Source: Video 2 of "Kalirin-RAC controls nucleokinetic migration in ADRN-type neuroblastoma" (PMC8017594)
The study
The authors use live imaging, cell and nuclear tracking, RNAi and inhibitors to study how cultured human neuroblastoma cells of the adrenergic (ADRN) type move.

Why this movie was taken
It follows experiments on flat, coated plastic and looks at several ADRN lines growing on top of three-dimensional collagen (the "pseudo-3-D" assay). No drug or siRNA is mentioned. Labelled panels: IMR-32 (top), NB-69 (middle left), SK-N-BE(2)c (middle right), HD-N-124 (bottom left; apparently the line the caption calls NB-S-124) and KELLY (bottom right). The frames seen are greyscale transmitted-light views without a colour marker. The caption also lists IMR-32_NM, which is IMR-32 expressing histone H2B fused to a fluorescent protein to mark nuclei; where it appears is unsure. In the last frame only the SK-N-BE(2)c panel remains and the others are black, probably because the clips differ in length. Scale bars 20 µm, in the IMR-32 and SK-N-BE(2)c panels. No clock is printed; the frame interval is not stated for this movie.

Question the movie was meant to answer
How do the shapes of the cell body, its processes and, where visible, the nucleus change over time on collagen, and do the lines differ?

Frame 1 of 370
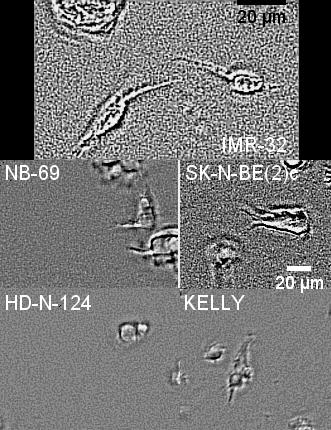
These neuroblastoma cells derive from the sympathoadrenal branch of the neural crest, and the adrenergic state keeps them close to immature sympathetic neurons. Such a cell has a compact soma, largely filled by the nucleus, and thin processes that are typically microtubule-rich with actin-driven tips. In migrating neurons, a leading process explores and adheres, then microtubule motors and actomyosin contraction bring the nucleus and soma forward, often in jumps. Mesenchymal cells instead spread a broad lamella and advance more continuously. Collagen, softer and more fibrous than coated plastic, tests which pattern these lines use.

At the start the lines are already polarised to different degrees. Two IMR-32 cells are spindle-shaped; one has a soma about 13 µm long, with a process of roughly 25 µm at one end and a short one at the other. The central SK-N-BE(2)c cell is wedge-shaped, extending two processes from one end and blunt at the other. NB-69 cells send thin processes out from beside a cluster. KELLY shows a compact cell beside an elongated group that probably contains several touching cells. The HD-N-124 cell is rounded and poorly spread, with a lobe about half its width on one side, which could be part of the cell or an attached fragment. A single frame cannot show which process leads, and the unlabelled nuclei are not clearly resolved.

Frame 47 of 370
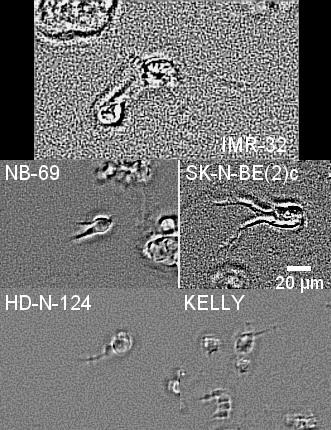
The cells are moving in a neuron-like way: a process extends and anchors, then the soma is pulled along it. The right-hand IMR-32 cell shows this best. Its soma barely moves at first, then travels about 35 µm toward its long process, whose tip advances much less, so the process shortens and a faint trail remains behind. Actomyosin contraction and microtubule motors probably drive this. Its neighbour's soma stays put while both its ends retract, leaving one thicker process pointing to the arriving cell.

SK-N-BE(2)c is in the extension phase, its two processes lengthening by roughly 25 µm with little soma movement. Two NB-69 cells part: one joins the upper cluster, the other leaves with processes ahead and a rounded rear.

The touching KELLY cells pull apart into separate cells. The HD-N-124 cell grows a single thin process from the side opposite its lobe while its soma shifts only slightly, so it acquires a front and a rear before it moves. Nuclear movement is still unresolved.

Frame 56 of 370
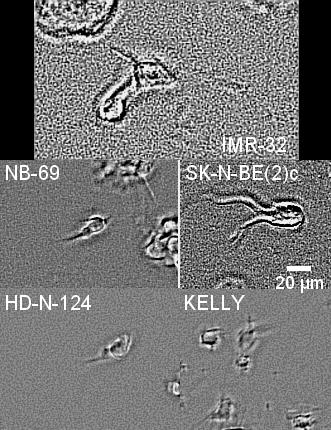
These cells now appear to be selecting among their processes: some are kept and extended, others withdrawn. SK-N-BE(2)c shows this most clearly, with one process advancing by roughly 10 µm while its sibling shortens by a similar amount and the soma stays in place, so the earlier extension phase has become asymmetric. Branched leading processes of migrating interneurons choose direction this way; competition for microtubules and adhesion is a plausible cause here.

The NB-69 free cell resolves its fork into one leading process and becomes spindle-shaped as its soma edges forward, leaving a short tail. A cell in the upper cluster sends out a new straight process. HD-N-124's soma stretches into the base of its process while the tip hardly advances, perhaps the start of translocation.

The arriving IMR-32 cell has paused against its neighbour. Its soma becomes angular, with a thin process growing beyond the contact and a point facing its old trail, suggesting repolarisation. KELLY's changes are partly obscured by focus.

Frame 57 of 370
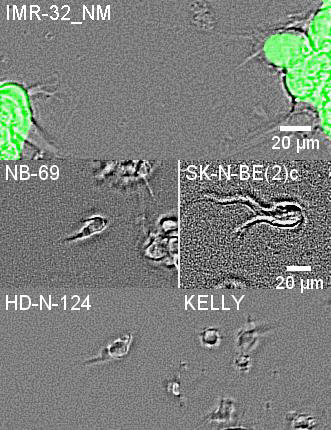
The top panel has cut to a different clip, IMR-32_NM, so its new clusters are not a response of the earlier IMR-32 pair, whose repolarisation stays unresolved. Here the cells sit in two compact aggregates about 150 µm apart by this clip's own scale bar, probably held together by cell-cell adhesion. That bar would make the one clearly outlined nuclear signal about 26 µm long, twice the IMR-32 soma measured earlier, so absolute lengths in this clip may be overestimated. The H2B signal fills the aggregates and stops short of the thin processes reaching into the gap, some nearly 40 µm long on the same bar. Processes are therefore exploring the collagen while nuclei remain behind in the clusters, the arrangement expected before nuclear translocation. One smooth, rounded nuclear signal bulges from the right aggregate beside a process, perhaps a cell starting to leave; elsewhere overlapping, near-saturated signal hides individual nuclei.

In the continuing clips, SK-N-BE(2)c keeps withdrawing its shorter process, by several micrometres, while the longer one persists and the soma stays put, supporting process selection. The free NB-69 cell appears to lose its short tail, consistent with rear detachment. Other differences are too small to interpret.

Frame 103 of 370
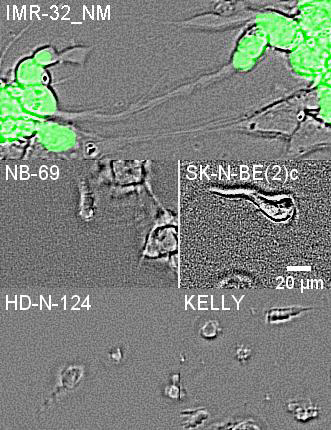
The IMR-32_NM aggregates are now linked by long processes, and nuclei follow into the bases, the order expected for neuron-like translocation. Faint strands cross the gap first and thicken into a cable about 120 µm long on the clip's scale bar, though which cells built it is unclear. Only later does the leading H2B signal on the right advance roughly 20 µm, elongating along its process. In the left aggregate, a small H2B-positive lobe narrows into an upper process, suggesting that the nucleus is squeezed forward, probably by actomyosin and microtubule motors.

HD-N-124 translocates in two quick steps, each marked by the authors' dot, which probably tracks the nucleus, with slower movement between. The second covers about three-quarters of a soma length in six frames. The rear lobe present from the start first stays behind on a stretched neck, then separates as that step begins, so it is probably a torn-off rear, although attached debris would look similar.

SK-N-BE(2)c fully withdraws its losing process, and its rear creeps forward by several micrometres as it does so. Its surviving process forks for a time, then resolves into one thick leader, so selection is repeated.

The free NB-69 cell's earlier choice proved temporary: a new process sprouts in a different direction while the old one is still present; the old one then withdraws, the soma rounds, and the new process lengthens. An NB-69 process also reaches between clusters, and one KELLY cell simplifies into a spindle as it moves.

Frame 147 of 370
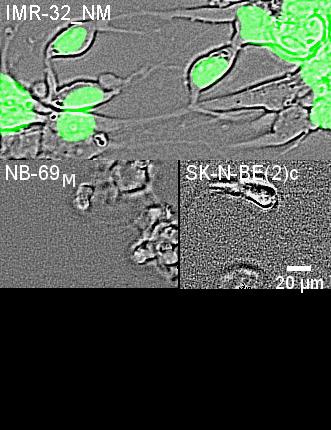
The nuclei now complete the squeeze, and soma translocation proceeds in discrete steps. In the upper left IMR-32_NM cell, an H2B-positive nub enters the process and slips back at least twice, the rear lobe refilling as it returns, before it holds. H2B signal then passes through a narrow neck as an hourglass, the front lobe growing as the rear one empties, and rounds up in an enlarged soma, leaving a thin trailing tail. The nucleus leaving the right aggregate first pushes a small nub forward, advances about one nuclear length, rounds and nearly stalls. Actomyosin pushing from behind, with microtubule motors pulling, probably deforms them. The back-and-forth suggests that the push must overcome a resistant nucleus or neck. The right cell's long leading process is no longer visible, and the cell now turns toward the lower strand.

HD-N-124 also pinches into two lobes as its soma moves forward by nearly a soma length, a third step marked by the authors' dot, then absorbs most of its process and rounds. SK-N-BE(2)c hardly moves for the first half, then its soma advances steadily by about 13 µm toward a nearly stationary process tip. The KELLY and HD-N-124 clips end during this interval, so their loss is not a cell response.

The free NB-69 cell withdraws its process, rounds, then becomes two-lobed; the added "M" probably marks mitosis, suggesting that division interrupts its migration.

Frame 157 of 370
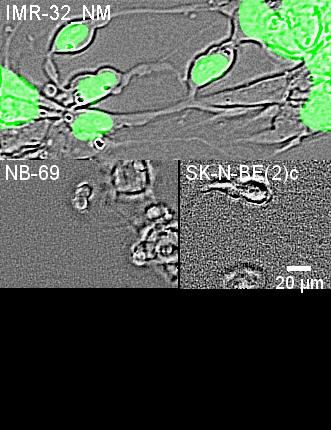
The neighbouring pair of IMR-32_NM cells beside the left aggregate now moves its nuclei forward. In the upper cell, the base of the leading process already carries a rounded, nucleus-free bulge, which swells as the nucleus approaches. An H2B-positive nub enters it, withdraws and re-enters more than once before filling much of it, for a net gain of about a third of a nuclear length. This repeats the hesitant entry seen in the upper left cell and suggests that pushing forces repeatedly work against a stiff nucleus. In migrating interneurons a step begins with a cytoplasmic swelling in the leading process and ends when the cell body moves into it [PMC7642122]; the bulge could be the same kind of structure, or a pressure-driven bleb. Its partner's nucleus advances a similar distance, mostly late, as it elongates toward a thickening process.

The two more advanced nuclei largely pause, showing that steps are not synchronised. The upper left cell withdraws a forward side branch but keeps the longer one.

The NB-69 doublet's two lobes become rounder and more distinct, supporting division, with no new processes yet. SK-N-BE(2)c's tip and rear both advance by about 5 µm, so translocation here accompanies renewed extension.

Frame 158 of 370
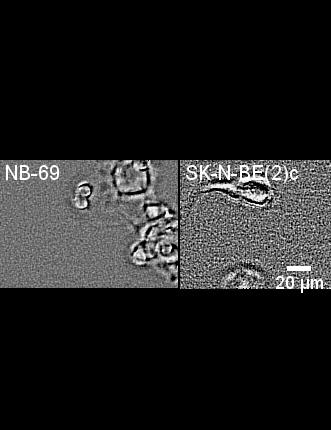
The IMR-32_NM clip ends here, so its loss is not a cell response. The record of labelled nuclei stops with the neighbouring pair partway through translocation and the two more advanced nuclei paused. Whether the pair's nuclei finish moving into their leading processes, and whether the paused cells jump again, stays unknown.

In the clips that continue, one frame brings little change. The NB-69 doublet keeps two rounded, closely apposed lobes with no process from either, as expected if the daughters have not yet re-adhered and repolarised; without a nuclear marker, completed division remains an inference. Cells in the nearby NB-69 clusters look more angular, but a slight focus change could explain this. SK-N-BE(2)c keeps a single leading process and a tapered soma, with no displacement beyond frame-to-frame variation, so its front-rear polarity persists between steps. From here, nuclear movement must be inferred from soma shape alone.

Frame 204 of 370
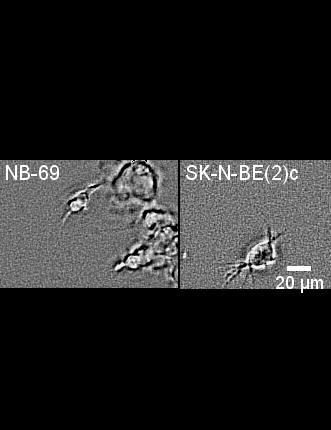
The NB-69 doublet leaves its rounded state and rebuilds polarity. It draws together, sprouts short processes at both ends, then quickly extends a longer one toward the upper cluster and a thinner one in the opposite direction, while the soma moves little. If it did divide, the daughters have not visibly separated; two apposed daughters each growing one process, or a single bipolar cell, would both fit, so my division reading remains unproven.

At the lower cluster's edge, a rounded NB-69 cell first sends out a thin process, which lengthens and thickens before the soma shifts slightly toward it. This again fits exploration, probably followed by microtubule entry, before translocation. Another cell there briefly rounds beside a second bright body, possibly a division.

The SK-N-BE(2)c panel cuts to another clip. Its new cell is multipolar: fine processes branch at one end and persist or sprout at the other while the soma barely advances, suggesting that no single leader has been selected.

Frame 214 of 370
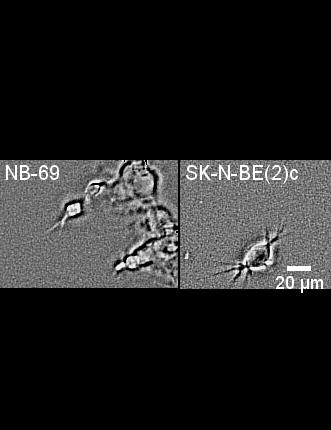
The NB-69 doublet now separates into two cells, which strongly supports my division reading and rules out a single bipolar cell. After a slow start, a smaller body slides out of the shared soma into the process toward the upper cluster. It draws away until the two centres lie about two soma diameters apart, and it now sits close to the cluster. Its process was in place first, so this daughter follows the extend-then-translocate sequence soon after rounding. A thin trailing strand remains between the cells, probably a stretched tail or perhaps a remnant of the division bridge. The sibling becomes compact and angular, shifts slightly the other way and keeps a forked process pointing away. The opposed processes probably pull the daughters apart, with actomyosin helping to bring the somata forward.

The SK-N-BE(2)c cell remains multipolar. Its lower branches fan out and one lengthens by several micrometres, but the soma stays put, so exploration continues without commitment. The lower NB-69 cell holds its short, thick process without advancing.

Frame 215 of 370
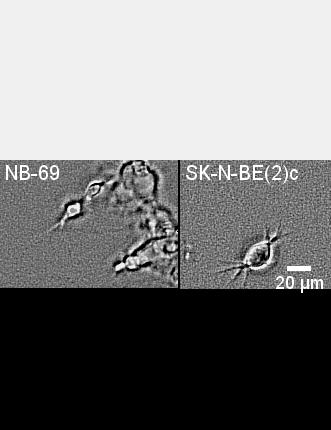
Over this single frame neither line takes a migratory step. The top panel going blank is an edit, not a cell response.

The NB-69 daughter near the upper cluster looks slightly more spindle-shaped, its long axis lying along the process that reaches toward the cluster. Its soma has not clearly advanced and the strand to its sibling remains, so the pair is separated at the level of the cell bodies but probably still tethered. The sibling keeps its compact soma and the forked process pointing away, so the two daughters hold opposite polarities.

The SK-N-BE(2)c soma appears smoother and more lens-shaped, with the angular lower side rounded off, while branched processes persist at both ends. A small change in cortical tension or adhesion could do this, but the processes also look fainter, so a focus shift is an equally good explanation. With no winning process and no soma displacement, the cell still appears uncommitted.

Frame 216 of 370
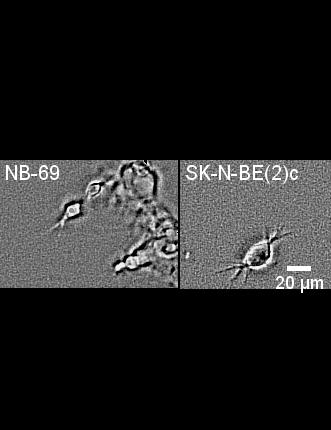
Neither line takes a migratory step in this single frame, and the blank top panel is only an edit.

Both NB-69 daughters hold their positions and opposite polarities: one points toward the upper cluster, and its sibling keeps the forked process directed away. The bright tail behind the upper daughter looks fainter, which might mean that the connection between the two is thinning, but one frame cannot separate this from focus or noise. The process near the cluster reaches its edge without the soma following, so the daughter is probably in the pause that precedes translocation.

The SK-N-BE(2)c soma keeps the lens shape it had in the last frame and stays in place. Its fine processes still fan out from both ends, with small differences in their angle and visibility, as expected if the tips keep probing the collagen while no side gains enough traction to pull the soma forward.

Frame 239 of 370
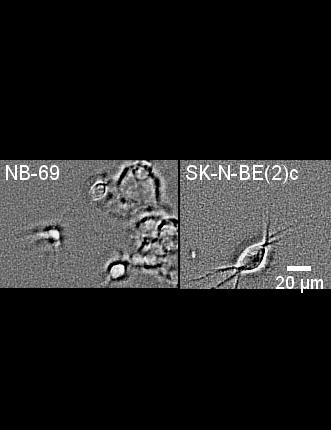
Two NB-69 cells now make the soma jump that their processes prepared. The free sibling barely moves at first, then a bulge swells at the base of its fork and the soma quickly shifts into it, stretching its rear behind. It then advances again, ending roughly two soma lengths from its start. One branch now leads while the other is reduced to a stub, so process selection accompanies translocation.

At the lower cluster's edge, the bulb at the tip of the thick process enlarges gradually as the lobe behind shrinks, then becomes a single rounded soma at the cluster's margin, with a thin process pointing outward. This resembles the earlier hourglass nuclear passage, probably driven by actomyosin squeezing, but the nucleus is unlabelled here.

The daughter near the upper cluster mostly rounds up as its process is lost from view, so the translocation I anticipated is at most a slight shift.

SK-N-BE(2)c lengthens processes at both ends, some by about 20 µm, while its soma becomes slimmer and moves only a few micrometres, consistent with opposing traction and no committed leader.

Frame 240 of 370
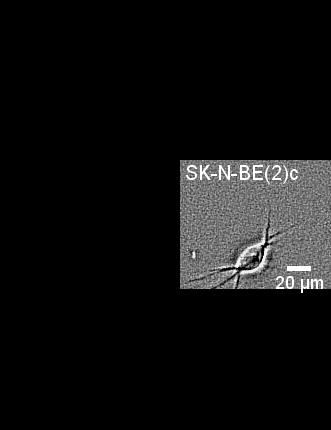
The SK-N-BE(2)c cell stays anchored between opposing processes and takes no migratory step in this single frame. Its soma keeps its place and lens shape, and the fine branches still fan out from both narrow ends, as expected if traction on the collagen remains roughly balanced. The upper processes change in contrast and the outline of the soma looks bolder. A focus shift could explain both, so I would not read them as thickening or retraction.

The NB-69 clip ends here, so the loss of those cells is an edit. Its record stops with the free daughter led by one main branch, its sibling rounded near the upper cluster, and the lower cell rounded at its cluster's margin with a thin process outward. Whether the two rounded cells repolarise and jump again stays unknown. From here, only this multipolar SK-N-BE(2)c cell can show whether an uncommitted cell eventually selects a leader.

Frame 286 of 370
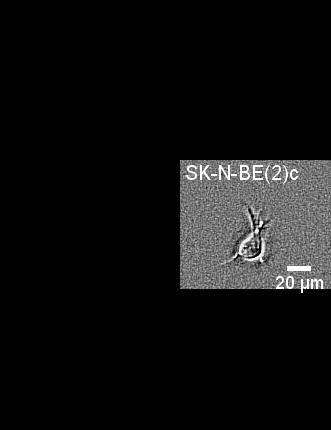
The SK-N-BE(2)c cell breaks its tug-of-war by giving up one end, then moves its soma toward the other. At first the lower processes seem to win: as they shorten, the soma edges about 5–8 µm toward them while the main upper process stays out. The lower end then fails. The most downward process withdraws, the remaining pair shortens almost completely, and a blunt, angular rear is left. At the upper end, a side branch is lost, but the main process persists and forks into a small fan. Only late does the soma reverse and shift about 8–10 µm toward this fan, rounding into a pear shape with a thin tail and a small point behind.

The fan's tips advance little, so the soma closes on an already established front. The early drift suggests that the lower processes still pulled while they shortened; loss of their adhesion probably then removed the opposing traction, and actomyosin contraction could both retract them and drive the soma forward. This answers whether an uncommitted cell can select a leader, although the front still has several competing branches and the nucleus cannot be followed.

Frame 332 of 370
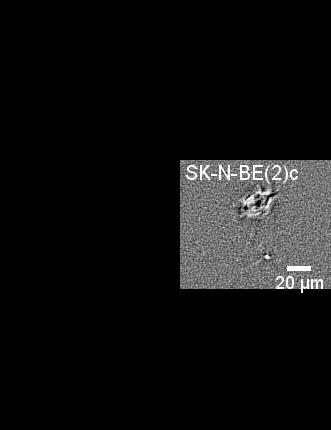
The SK-N-BE(2)c cell carries its soma fully into the front it had selected, travelling about 35 µm. It first releases its rear: the thin tail disappears and a small bright body stays fixed on the collagen, probably a torn-off piece of the rear point. The soma rounds and advances quickly, slows for a while, then speeds up again, so this translocation is stepwise but without the long pauses seen earlier.

The fan's branches meanwhile swing apart into a T, one extending a fine process sideways, while their junction moves forward and the tips gain little forward ground. The two arms probably share traction, with actomyosin pulling the soma up behind the fork. Once the soma reaches the crossbar, both arms shorten, leaving one short stout process.

The cell ends irregular and low in contrast. Because the remnant stays sharp, a whole-field focus shift is unlikely; spreading, or a change of depth in the collagen, fits better. The nucleus cannot be distinguished.

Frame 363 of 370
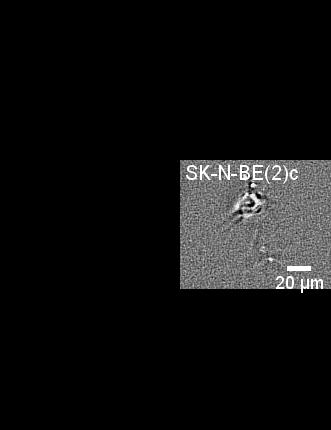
The SK-N-BE(2)c cell repolarises after its long translocation, dropping its old front and testing a new direction. The stout process it kept earlier is withdrawn as a thin one emerges from the opposite, lower side. The new process quickly reaches about 20 µm, thickens, and then shortens and broadens into the soma. Meanwhile another process with bright, bead-like swellings points away at the upper end, partly hidden by the label.

The soma becomes more compact and moves only about 6–8 µm toward the lower process, mostly after that process has thickened. This suggests microtubules and cytoplasm probably entered it before actomyosin drew the soma in, but the partial retraction could equally mean that its adhesion failed. Opposing traction from the upper process may limit the step, so no full jump follows.

The rounder, bolder soma shows that the earlier low-contrast state was temporary. Faint strands run from the remnant toward the cell; they could be retraction fibres or collagen under tension. The remnant itself dims and shifts slightly. The nucleus remains unresolved.

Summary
These adrenergic neuroblastoma cells mostly move like migrating immature neurons: processes explore the collagen, one is favoured, and the soma then moves into it, often in steps. Actomyosin and microtubule motors probably supply the force, but neither was visualised. The frame interval is unknown, so times are frame numbers; the study's flat-assay IMR-32_NM movie is timed every 5 min, which may not apply here.

An IMR-32 soma travelled about 35 µm toward its process by frame 47. SK-N-BE(2)c extended two processes, kept one (47–103), then advanced about 13 µm, mostly at 124–147. HD-N-124 grew a process by 47, then moved in three steps that the authors mark with a dot (58–66, 86–92, 114–121). In IMR-32_NM, H2B-marked nuclei entered process bases and squeezed through as hourglasses (57–157). An NB-69 cell grew a new process before dropping the old one (57–103), then rounded and probably divided (103–157). Its daughters separated by 214, and one jumped by 239. A second SK-N-BE(2)c cell stayed multipolar (204–240), edged toward its lower processes, lost them by 286, advanced about 35 µm the other way by 332, then tested a new direction by 363.

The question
The movie answers this partly. It clearly shows processes extending, branching and withdrawing while the soma lags, then the soma stretching, pinching or rounding as it advances (47, 103, 147, 239, 286–332). It shows nuclei elongating and constricting only in IMR-32_NM (57–157, best at 104–122 and 150–157). Elsewhere, nuclear shape is inferred, and the HD-N-124 dot gives position only.

The lines share this sequence but look different: SK-N-BE(2)c ranges from one long leader to many fine branches, NB-69 cells often round up, and KELLY is least informative. With few cells, separate clips and unequal lengths, these may be cell-to-cell differences. Sizes are hard to compare: the IMR-32_NM scale bar makes nuclei about 26 µm long, twice the IMR-32 soma in this movie, and the HD-N-124, NB-69 and KELLY panels have none. The movie shows no flat-plastic comparison.

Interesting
First, two IMR-32_NM nuclei entered the process and slipped back before advancing (104–113; 150–157), the second into a nucleus-free bulge. This could be a neuronal-type swelling, which precedes cell-body movement in interneurons [PMC7642122], or a bleb, with the nucleus resisting the push. Fairly sure of the motion, unsure of its cause. Test: image centrosome, myosin and H2B together; inhibit myosin or dynein; alter lamin A/C.

Second, the NB-69 daughters grew opposed processes before their somata separated (204–214), so repolarisation after division may also disperse cells. Fairly sure they divided, less sure of the pulling. Test: label nuclei and tubulin, then laser-cut one process.

Third, HD-N-124 (87–89) and SK-N-BE(2)c (286–332) left small remnants behind. The HD-N-124 one was a lobe at the cell's rear from frame 1; the other was a small rear point. These may be torn-off rears, suggesting that contraction can outpace adhesion release; attached debris is possible. Moderately sure. Test: label membrane and integrins, and vary collagen density or calpain and myosin activity.

